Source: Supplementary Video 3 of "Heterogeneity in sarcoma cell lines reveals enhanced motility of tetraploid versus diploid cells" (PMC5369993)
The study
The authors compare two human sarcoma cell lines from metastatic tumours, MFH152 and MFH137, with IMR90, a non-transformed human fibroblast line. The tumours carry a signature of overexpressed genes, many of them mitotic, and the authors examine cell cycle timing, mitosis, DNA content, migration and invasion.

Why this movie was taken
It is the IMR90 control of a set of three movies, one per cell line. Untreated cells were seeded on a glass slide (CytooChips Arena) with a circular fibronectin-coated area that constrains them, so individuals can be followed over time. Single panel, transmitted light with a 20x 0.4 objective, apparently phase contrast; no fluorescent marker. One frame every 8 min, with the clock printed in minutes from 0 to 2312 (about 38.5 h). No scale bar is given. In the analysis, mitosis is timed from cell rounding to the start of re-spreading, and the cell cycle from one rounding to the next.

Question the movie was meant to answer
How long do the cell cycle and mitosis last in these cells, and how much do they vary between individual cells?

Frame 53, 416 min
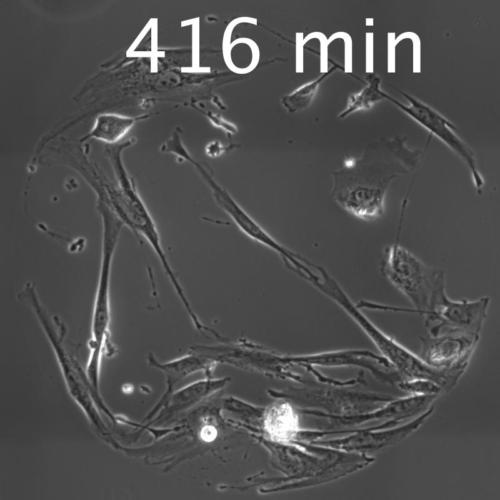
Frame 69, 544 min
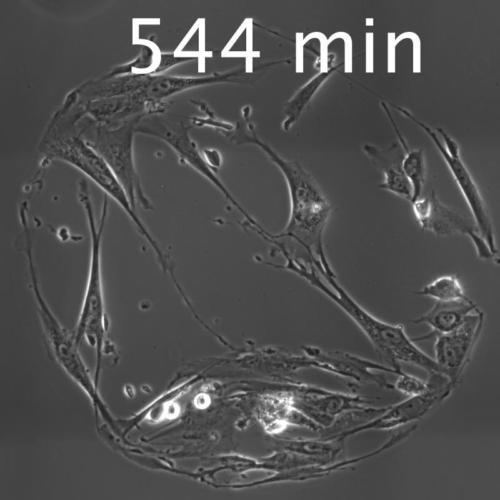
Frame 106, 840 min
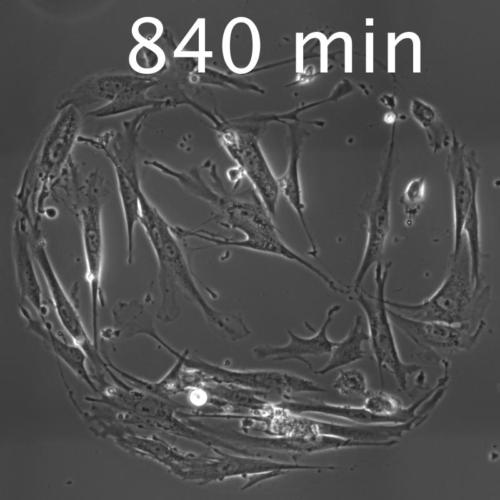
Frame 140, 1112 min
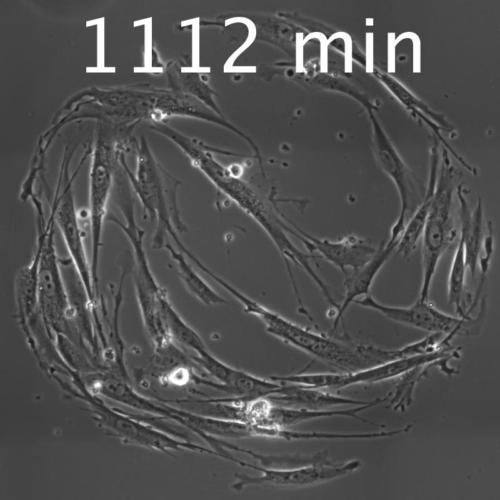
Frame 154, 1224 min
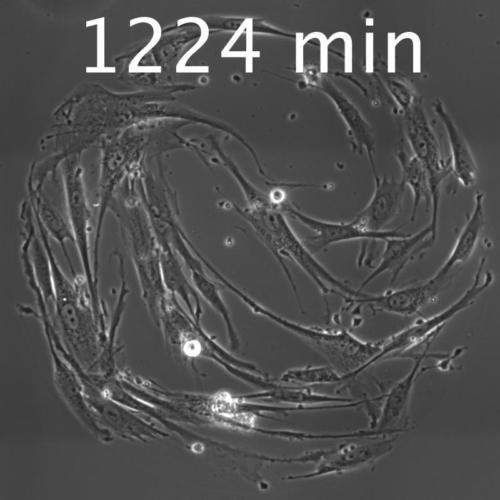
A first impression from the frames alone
Divisions fall into two groups separated by about 11 h without a resolved mitosis. About nine mitoses run from 296 to 840 min, with one more at 936-976. None is resolved until 1656 min, after which about sixteen follow by roughly 2060. The cells were not deliberately synchronised as far as stated. Detachment and reseeding may have partly aligned them, for example by holding cells in G1 until they spread, since normal fibroblasts need adhesion to enter S phase. If so, a window as long as this one samples partly aligned cycles rather than an asynchronous population. The spacing of about a day is a population figure, not a cycle length. The cause is inferred.

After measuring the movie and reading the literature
Fibroblast divisions pause twelve hours between two bursts
In one film of freshly reseeded normal human fibroblasts, ten divisions occur in the first 16 hours, none can be seen for the next 12 hours, and sixteen follow within 6 hours, which suggests, without proving, that the cells were partly in step although no one is reported to have synchronised them.

Normal fibroblasts are expected to divide at scattered times unless something has set them in step. In this one film of IMR90 cells on one fibronectin disc, they do not. Why is untested: lineages could not be followed, there is no phase marker, and no second IMR90 disc is supplied.

What is seen: all 26 divisions that I could resolve on the disc fall into two groups, 10 rounding between 296 and 940 min and 16 between 1656 and 2008 min. None of the 26 falls in the 716 min between. A ring filter recovers 23 of the 26; the other three lie under the clock digits, where it was masked. I therefore read the clock strip separately through the gap and found no division, although the three known ones are visible there. Forty-five other candidates are debris, blebs or cell edges, apart from the known mitosis at the start. The first reader's counts are essentially right.

Is it more than chance? With 26 independent events a gap this long arises in 1.2% of cases or fewer. Sister cells tend to divide together, though, and with about 13 independent events the figure is 10%. Partial synchrony is likely, not proven.

The proposed cause is only partly supported. Many cells are unspread at the start, and normal cells need adhesion to finish G1. But cells that divide 5-9 h later had probably passed G1 already, which counts against a simple G1 hold. A better version, inferred, is that late-cycle cells finish first while G1 cells are held and divide later. Alignment in the stock culture fits equally well. The two sarcoma films show no obvious equivalent gap, but were read coarsely and are different cells.

The nearest paper that I opened shows late-cycle stem cells dividing first after plating; another shows unexpectedly synchronous stromal colonies. What is left as new is this instance only.

The source passages and Figure 2 give no division times. Figure 2A puts every IMR90 cycle at about 20 h or less. Daughters of the three earliest on-disc mitoses could not have redivided before 20.1-22.7 h, and about ten divisions would be expected in the gap if all daughters cycled at 17.2 h. If only a fifth or fewer redivided, an empty gap is not surprising, so the figure is not contradicted. The 21.0-h spacing is a population figure, not a cycle length.

A FUCCI reporter, several discs and different seeding delays would decide.

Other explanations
1. Chance clustering with correlated sisters in a small population: about 20%. Independent models give at most 0.012, but 13 effective events give 0.10.

2. Alignment before seeding (confluent stock, medium change): about 20%. Not separable in this movie; stock confluence is not stated in the passages read.

3. Missed or non-rounding divisions: about 5%. Against: 23 of 26 recall outside the clock, separate reading of the clock strip, 45 crops. Divisions without rounding or just outside the frame cannot be excluded.

4. Circadian gating: about 3%. In NIH3T3 cells clock resetting did not shift divisions (PMC4299496).

5. Crowding or light damage: about 2%. The second group comes at higher density and later exposure than the gap.

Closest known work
Nearest: PMC4110749 (opened), time-lapse of hESC after plating. Same: early divisions come mainly from late-cycle cells (median 8 h). Differs: stem cells, heavy death, and no silent gap followed by a second burst in the passages read.

PMC13473582 (opened): human marrow stromal colonies divide more synchronously than a non-interacting branching model allows. Differs: single-cell clones starting from one common mitosis; here about 20 separately seeded cells.

PMC3741384 (opened): normal cells need integrin adhesion to finish G1 and cytokinesis. Mechanism only.

PMC4299496 (opened): NIH3T3 clock resetting did not shift divisions.

PMC4671069 (abstract only): contact-inhibited Swiss 3T3 fibroblasts re-entering the cycle after dilution, a deliberate synchronisation.

Left as new: only the instance, a two-burst pattern with an 11.9-h silence in one undeclared-synchrony IMR90 control film, and its bearing on reading cycle lengths from such a window.

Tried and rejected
My first draft implied that the ring filter also recovers mitoses under the clock. It does not: recall is 23 of 26 and all three misses are there. The clock strip was then read by eye.
Filter scores alone: too many debris hits, so every event was confirmed by eye.
Backward template tracking of ten second-group cells, and longer tracks for three: slid onto neighbours or empty ground, so no lineage or single-cell cycle time is claimed.
Adding the two excluded events (about 312 and 832 min) lowers the chance probability slightly.
Event near (360,92), frames 251-263: one mitosis plus a slow-spreading daughter, not two.
Rigorous counts in the MFH movies: not possible at 200 px.

